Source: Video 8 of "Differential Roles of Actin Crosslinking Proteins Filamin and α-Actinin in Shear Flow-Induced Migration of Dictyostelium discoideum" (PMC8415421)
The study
The authors expose single, vegetative (growth-stage) Dictyostelium discoideum amoebae, grown on bacteria, to fluid shear flow in a chamber slide. They test what actin crosslinking proteins, including filamin (ddFLN), do in the cells' response to this mechanical stimulus.

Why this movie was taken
It compares cells under continuous flow at a shear stress of 6 dyn/cm2. All cells are from a filamin-null strain. Left panel, labelled "vector": cells carrying an empty vector, so no filamin. Right panel, labelled "ddFLN": the same strain with mCherry-tagged filamin put back. Cells also express RBD-GFP, a sensor of active Ras, but the imaging is brightfield, so no fluorescence is shown. Flow runs from right to left (arrow, "FLOW ON"). One frame every 10 s, 200X magnification; no scale bar. The printed clock (min:s) runs from 00:00 to 18:00; the movie begins 2 min after flow was started. Playback is ten frames per second.

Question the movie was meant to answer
How do cells with and without filamin move during continuous flow, and does their movement have any direction relative to the flow?

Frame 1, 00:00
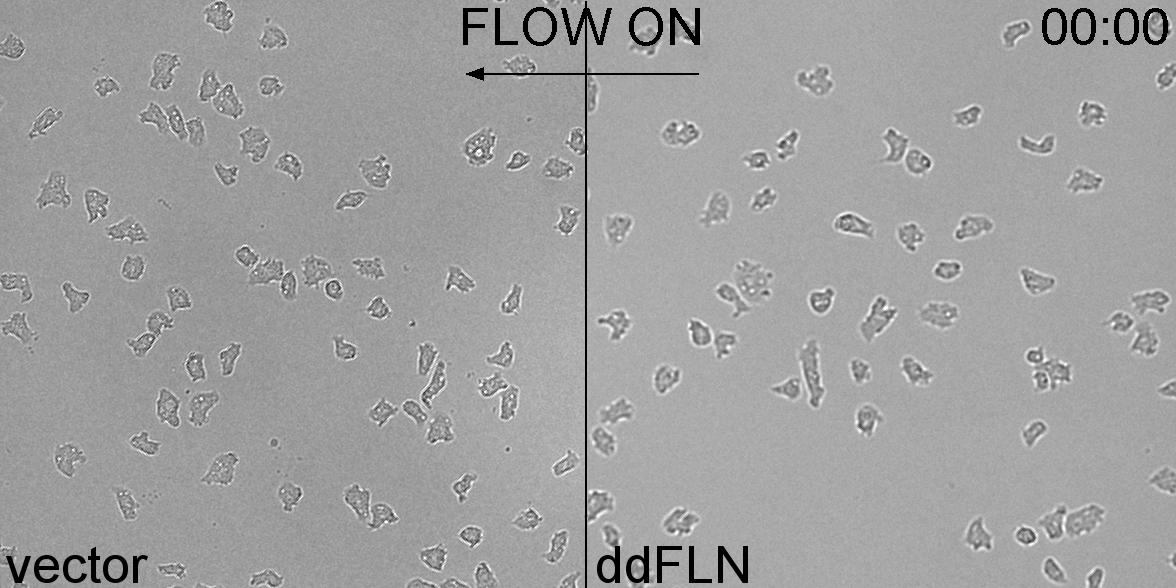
These are vegetative Dictyostelium amoebae, which crawl by polymerizing branched actin into pseudopods at the front while myosin II contracts the rear and sides, and adhesion transmits the force to the substrate. Growth-stage cells are weakly polarized, so Ras activity and the protrusions it promotes can arise at several places on the cortex. Filamin, a flexible dimer, crosslinks actin filaments at wide angles into an elastic network that can bear and perhaps sense load. Fluid drag pulls on this cortex and its adhesions. In earlier work, shear onset triggered a brief burst of Ras activation and actin assembly. Sustained flow can also steer crawling, but the heading depends on conditions: vegetative cells elsewhere crawled downstream at a stress about seven times higher (PMC3919814). The movie starts two minutes into flow, so it probably misses most of that burst and tests sustained steering, with and without filamin.

At this point both populations remain attached despite the drag, so filamin is not strictly required for holding on at this stress. Many cells have lobed or spiky margins consistent with active protrusion, and a few, including an elongated filamin-rescued cell, look more polarized. Neither population shows an obvious shared alignment with the flow: in the rescued cells, protrusions point in various directions. One frame cannot reveal speed or direction of travel, so any bias must come from following the cells.

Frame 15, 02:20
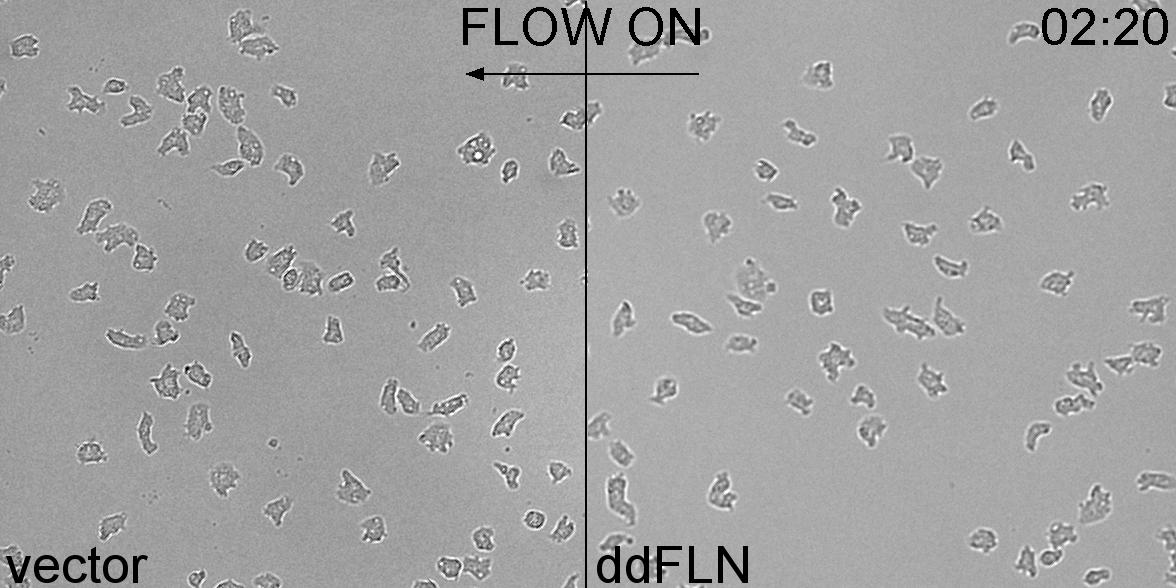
Both populations are crawling, not sliding: neighbouring cells travel at different rates and in different directions while their margins extend and withdraw, which passive drag would not produce. A directional bias may already be emerging with filamin. Rescued cells have shifted toward the incoming flow by about a quarter of a cell length on average, a few by about a whole length, while some barely moved and a few went downstream. Filamin-null cells are comparably mobile, but their paths look more mixed, with some advancing upstream and others going sideways or downstream. Two minutes is too short for a firm comparison.

The elongated rescued cell noted earlier shortened within 20 to 30 s, branched by 00:50, then reshaped along the flow axis and ended lobed and roughly two-thirds of a cell length upstream, so its early polarity was transient although it still gained ground. Turnover this fast fits competing pseudopods, with actin assembling at new sites while myosin II withdraws losers. Filamin's crosslinks probably help convert asymmetric load on the cortex into a preference for upstream pseudopods.

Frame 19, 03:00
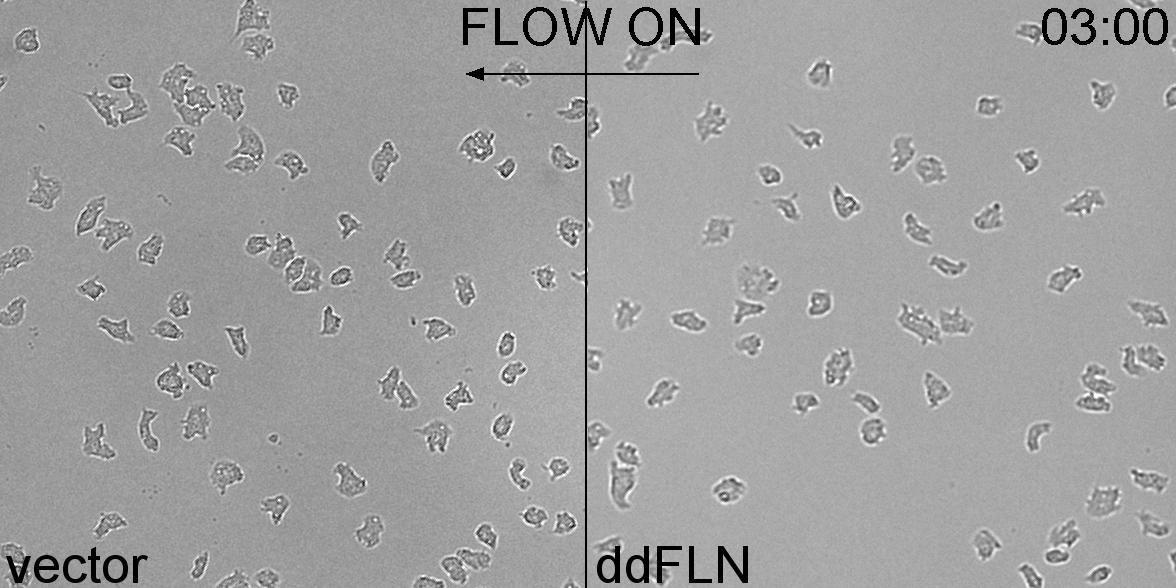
Both populations keep remodelling and crawling, but the filamin-dependent steering I suggested earlier gets no support over these 40 s. Upstream shifts of a fraction of a cell length occur among filamin-null as well as rescued cells, while many in each group stay nearly in place and a few go downstream. A small common sideways shift of the null cells is stage drift, since debris shares it.

One filamin-null cell moves upstream with a thin tail trailing downstream, then draws the tail in and tucks against a larger neighbour by 03:00. Front advance and rear release therefore still work without filamin, probably through actin assembly in front, myosin II contraction behind, and other crosslinkers holding the cortex together.

Among rescued cells, a two-lobed one rounds up within about 20 s and a star-shaped one becomes more compact, so filamin has not locked the cells into stable polarity. If it biases direction, that will probably emerge as a small preference summed over many pseudopod cycles.

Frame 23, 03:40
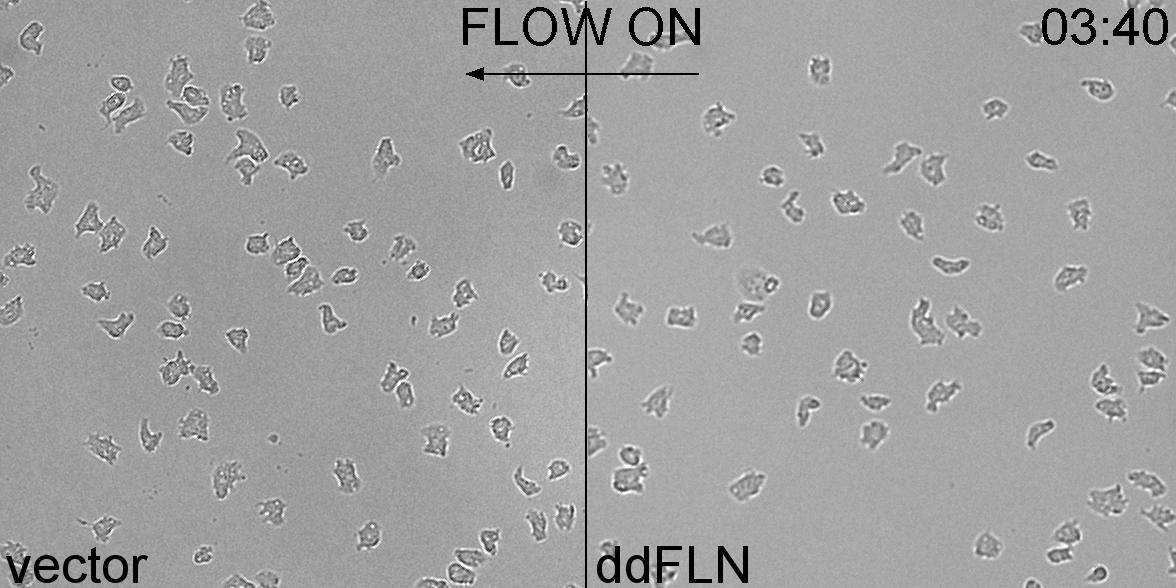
Amoebae in both populations keep cycling pseudopods, and the upstream lean remains weak and shared. Rescued cells that advance most move about half a cell length toward the incoming flow, but others stall or shift downstream. Several filamin-null cells also edge upstream, so filamin-specific steering still lacks clear support.

One null cell touching a neighbour elongates obliquely, pulls away upstream and compacts by 03:40, while a star-shaped null cell withdraws its downstream spike within about 20 s. Cortical contraction and adhesion release therefore work without filamin, probably through myosin II. In the rescued population, a long cell beside a rounder partner likewise draws in its tail and becomes compact.

The large, flat rescued cell stays spread as a pale disc while a dark knob at its upstream margin enlarges into a ring-like, refractile bulge by 03:40. No other cell comes up to that margin, so the bulge more probably belongs to the disc-like cell itself, as a ruffle, a cup or a thickened, contracting part of the body, than to a neighbour. Damage or an overlapping small cell cannot be excluded in brightfield.

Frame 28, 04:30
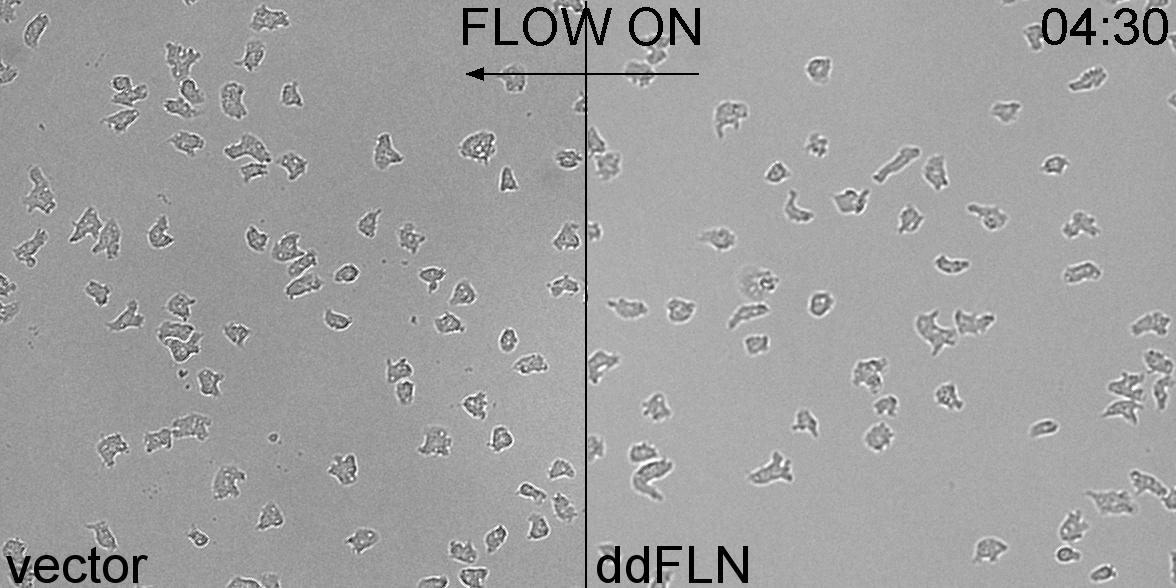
The upstream lean is clearest among rescued cells over these 50 s, though still modest. Several filamin-rescued cells advance toward the incoming flow by up to about half a cell length or slightly more, against only a few going downstream. Many filamin-null cells hold position, yet some advance almost as far, so filamin may strengthen the bias but does not appear necessary for it.

The biggest rescued advances come with reshaping. A lobed cell touching a smaller neighbour bends into a crescent by 04:00, and an oblong cell lengthens and branches toward the flow by 04:30, consistent with new actin-driven pseudopods favoured upstream. Another rescued cell is a counterexample: it lengthens obliquely mainly at its downstream end, so load does not dictate where every protrusion forms.

The refractile bulge on the pale disc turns irregular and lobed while the disc stays put. That favours active protrusion by one live, broadly spread cell over inert remains, but does not exclude a damaged one.

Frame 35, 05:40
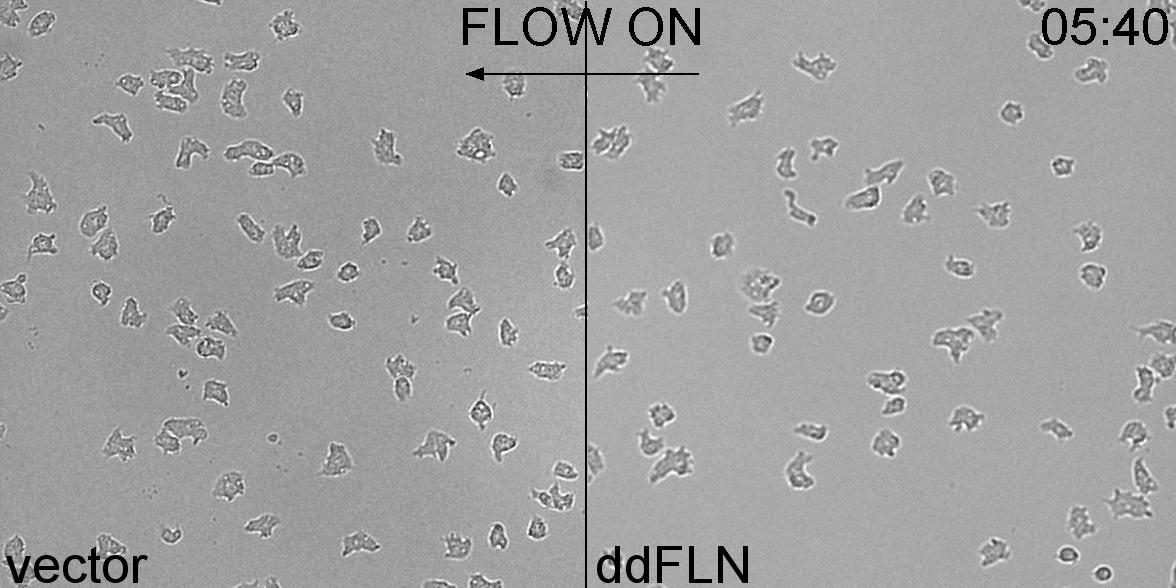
The filamin-dependent bias is now easier to see. Most rescued cells step toward the incoming flow, typically by about a fifth of a cell length, while filamin-null cells reshape just as actively but scatter: several advance upstream, many stay put, and others go downstream by up to about half a cell length. My earlier doubt about filamin-specific steering therefore weakens, although upstream steps still occur without it.

The rescued cell that had branched toward the flow completes that step, withdrawing its downstream end and compacting into a crescent almost a cell length upstream. Another lengthens obliquely upstream until about 05:00, then broadens and draws in its rear. Filamin probably helps by letting upstream pseudopods persist until myosin II retracts the rear, so fewer protrusions are wasted. The bias is not absolute: the long oblique rescued cell withdraws its upstream end and shifts downstream.

The refractile bulge stays at the upstream margin of the pale disc, as expected if it is part of that cell.

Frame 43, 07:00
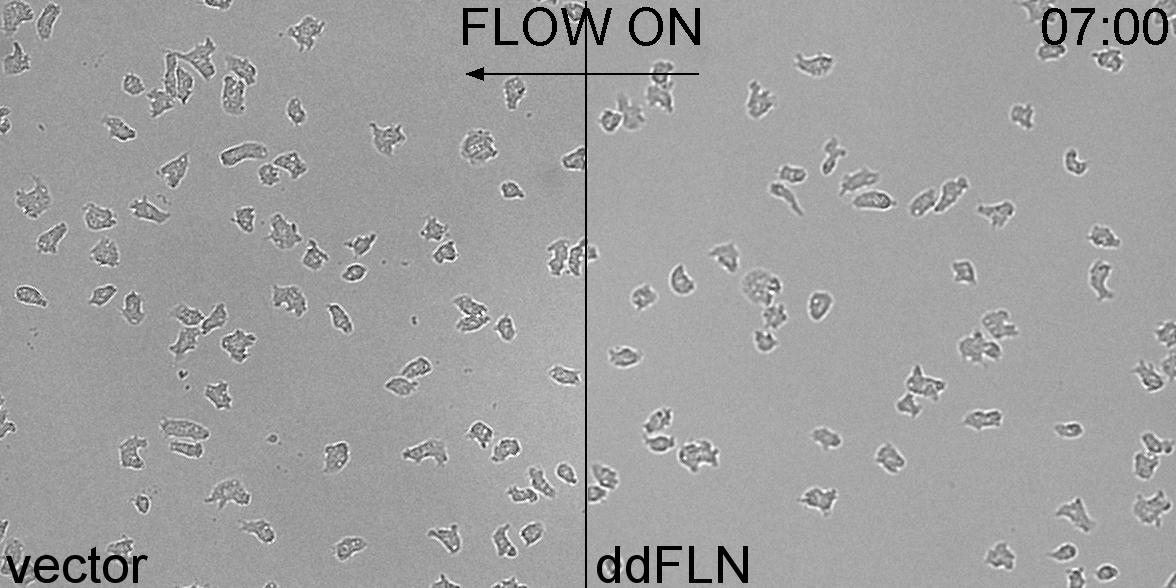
The difference between the populations is clearest yet: filamin-rescued cells make a broad upstream shift, while filamin-null cells keep crawling with little net direction. A typical rescued cell gains about a fifth of a cell length against the flow in 80 s, over a third of them gain more than a third, and the best about a whole length. Some null cells advance half a length or more, but others go sideways or downstream and many hold position; fixed debris rules out drift as the cause of that scatter. Null cells still form and withdraw lobes, so the defect looks more like steering than protrusion. Filamin probably links drag-induced cortical strain to where actin assembles, or stabilizes upstream pseudopods once formed.

The largest rescued step takes several pseudopod cycles. A lobed cell compacts by 06:10, branches again, and ends about one length upstream, passing its slower, smaller neighbour. Exceptions persist: the long oblique rescued cell broadens and keeps shifting downstream, a narrow, L-shaped rescued cell beside it forms a broad downstream front and a thin upstream tail by 07:00, and the former crescent travels more across the flow than against it. Filamin therefore biases the choice of front without dictating it.

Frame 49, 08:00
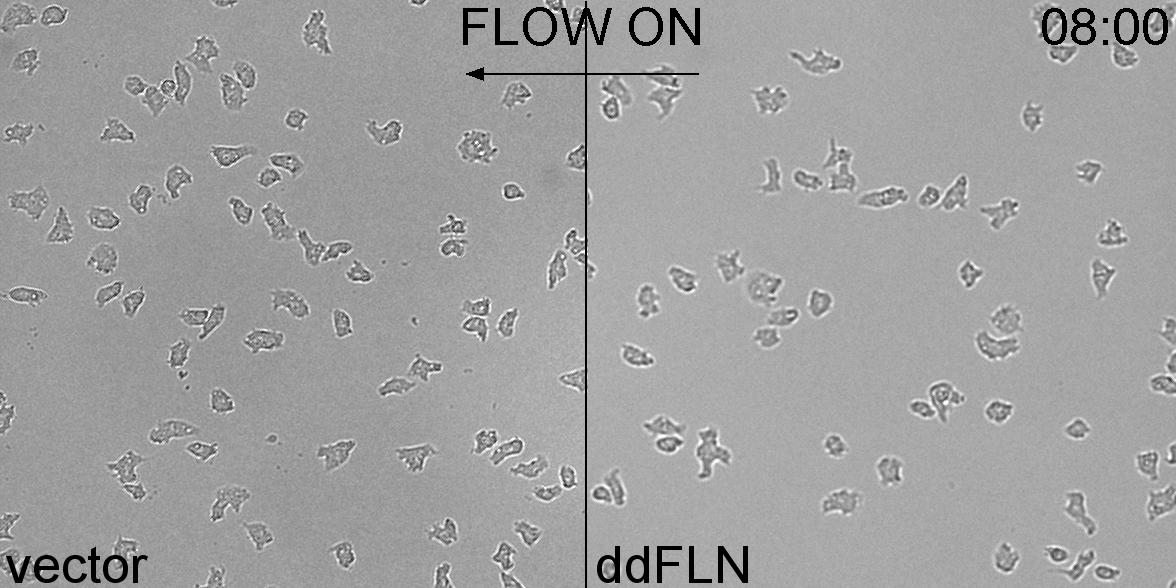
Filamin-rescued cells continue to climb against the flow: typical gains are about a sixth of a cell length in this minute and the best about two-thirds, while a few stall or slip downstream. Filamin-null cells still scatter. One travels steadily upstream by most of a cell length as another goes about two-thirds of a length downstream until it meets a neighbour, so individual null cells can keep a heading; what they lack is a strongly shared one. That again points to steering rather than motility.

The rescued cells do not need an elongated, flow-aligned shape to advance. A branched cell throws out a thin spike across the flow and withdraws it by 07:40, extends an upstream lobe, then shortens into a compact body with a sideways tail. An oblong cell rounds up while moving upstream, and another stretches across the flow yet still gains ground. Filamin therefore probably biases which protrusions gain adhesion and survive, with myosin II removing the rest. The narrow rescued cell that had led with a downstream front draws in its upstream tail, ending about half a length farther downstream.

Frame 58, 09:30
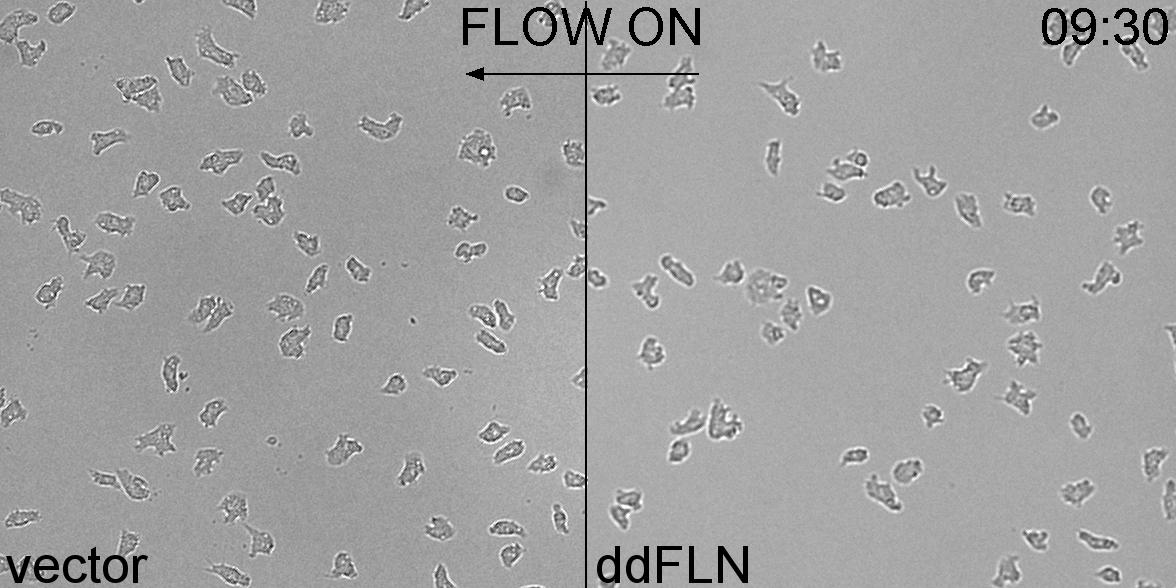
The filamin-rescued amoebae keep ratcheting upstream. Most gain a quarter to about one cell length, although several stall, move across the flow or slip downstream. Filamin-null cells show no shared heading: two isolated cells each advance about one length upstream, another slips steadily downstream by about half a length, and many hold position. Some null cells can therefore still climb against the drag, so filamin probably makes upstream steps more frequent across the population without being required for any one of them.

The rescued cells advance by extending and then resetting. A crescent-shaped cell stretches into an upstream wedge by 08:40–09:00, then becomes star-shaped by 09:20, having kept its gain. Another, trailing a thin tail at 08:00, withdraws it by 08:20 and leaves its smaller neighbour, moving obliquely upstream. Filamin crosslinks probably help the cortex favour upstream pseudopods even as the cell's overall shape resets. The pale disc barely advances while its refractile upstream margin flattens and bulges again, more like a live cell's own ruffling edge than a separate passenger.

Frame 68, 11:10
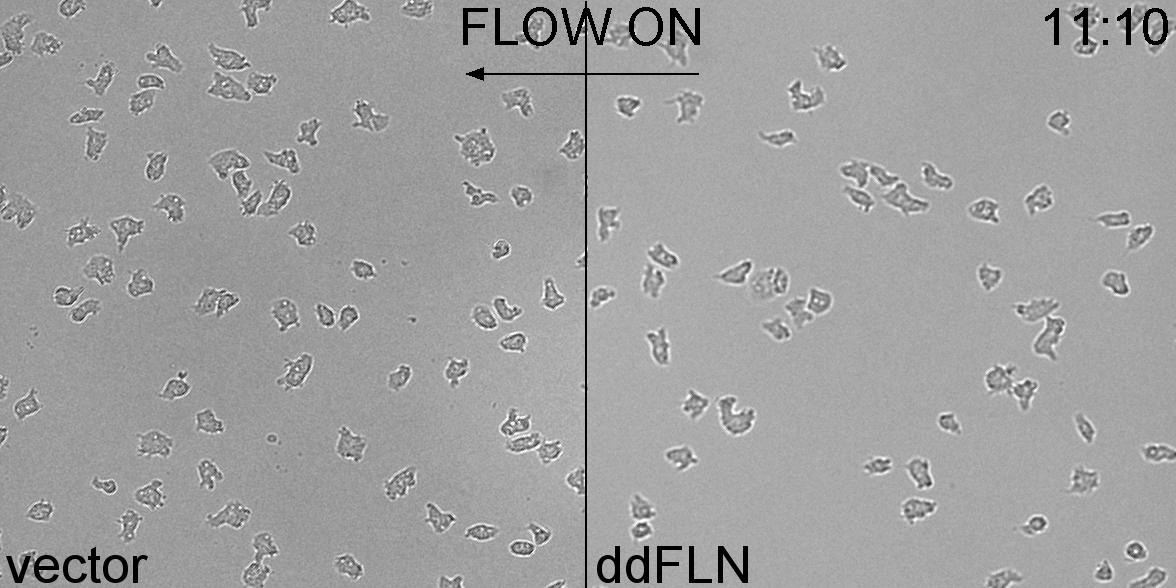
The filamin-rescued amoebae keep their shared upstream bias, most gaining a quarter to one cell length against the flow, while a few stay put or slip slightly back. Filamin-null cells remain more scattered: two small cells climb steadily by about a length, several others edge upstream, and two slide downstream by more than half a length. My "no shared heading" for null cells may therefore be too strong; a weak upstream lean without filamin remains possible.

One null cell stretches upstream until about 10:40, then turns and carries its body back, losing the gain. A rescued cell instead stretches, branches and compacts repeatedly while still ratcheting about one length upstream, until it meets a neighbour that had lengthened across the flow without advancing much. Filamin crosslinks probably help successive pseudopod cycles keep the same bias, perhaps by reinforcing the strained cortex, though brightfield shows neither filamin nor adhesions. Drag and myosin-driven retraction could also contribute to the null cell's reversal.

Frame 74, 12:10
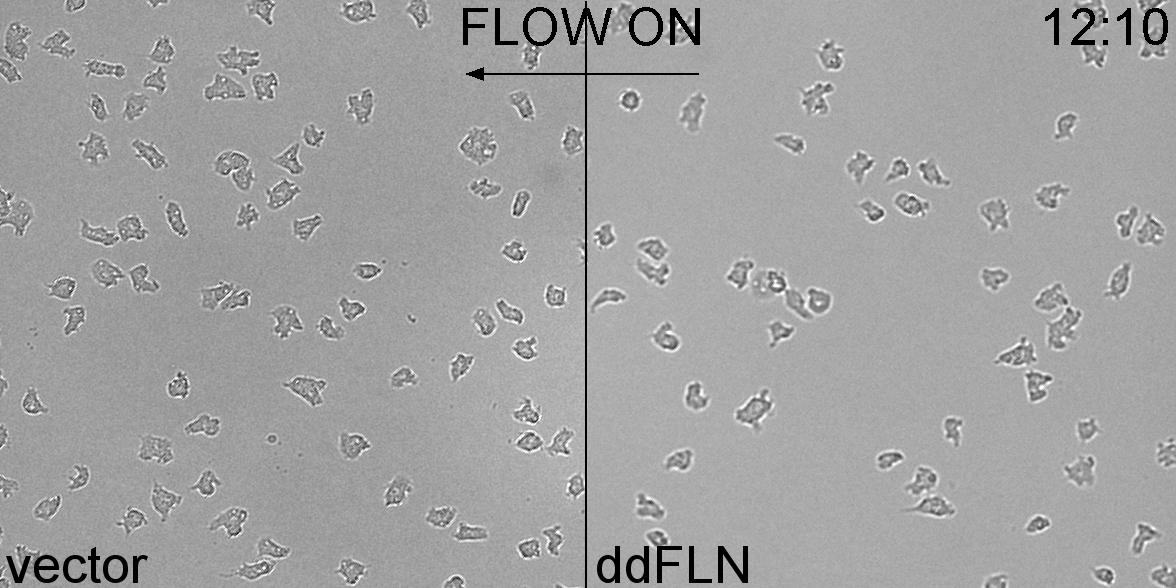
Filamin-rescued amoebae keep moving upstream, typically by about a fifth of a cell length and up to a bit over half, with a few holding position. Filamin-null cells also show a small upstream lean over this minute. Several gain up to half a length, but many stay put, and one small cell slips steadily downstream by nearly a length. The suspected weak bias without filamin therefore gains some support, and filamin more likely amplifies the response than creates it.

The rescued cells show front advance coupled to rear release. In a large cell beside a neighbour, a lobe pushes upstream while a long sideways arm persists until about 11:50, then shortens as the body compacts. Another rounded cell becomes a wedge, travelling obliquely upstream with a tapered tail behind, and a third trails a thin downstream tail as its body advances. These tails are probably regions of lingering adhesion, stretched before myosin II retraction frees them. Filamin may keep the cortex mechanically continuous so that upstream gains survive each retraction.

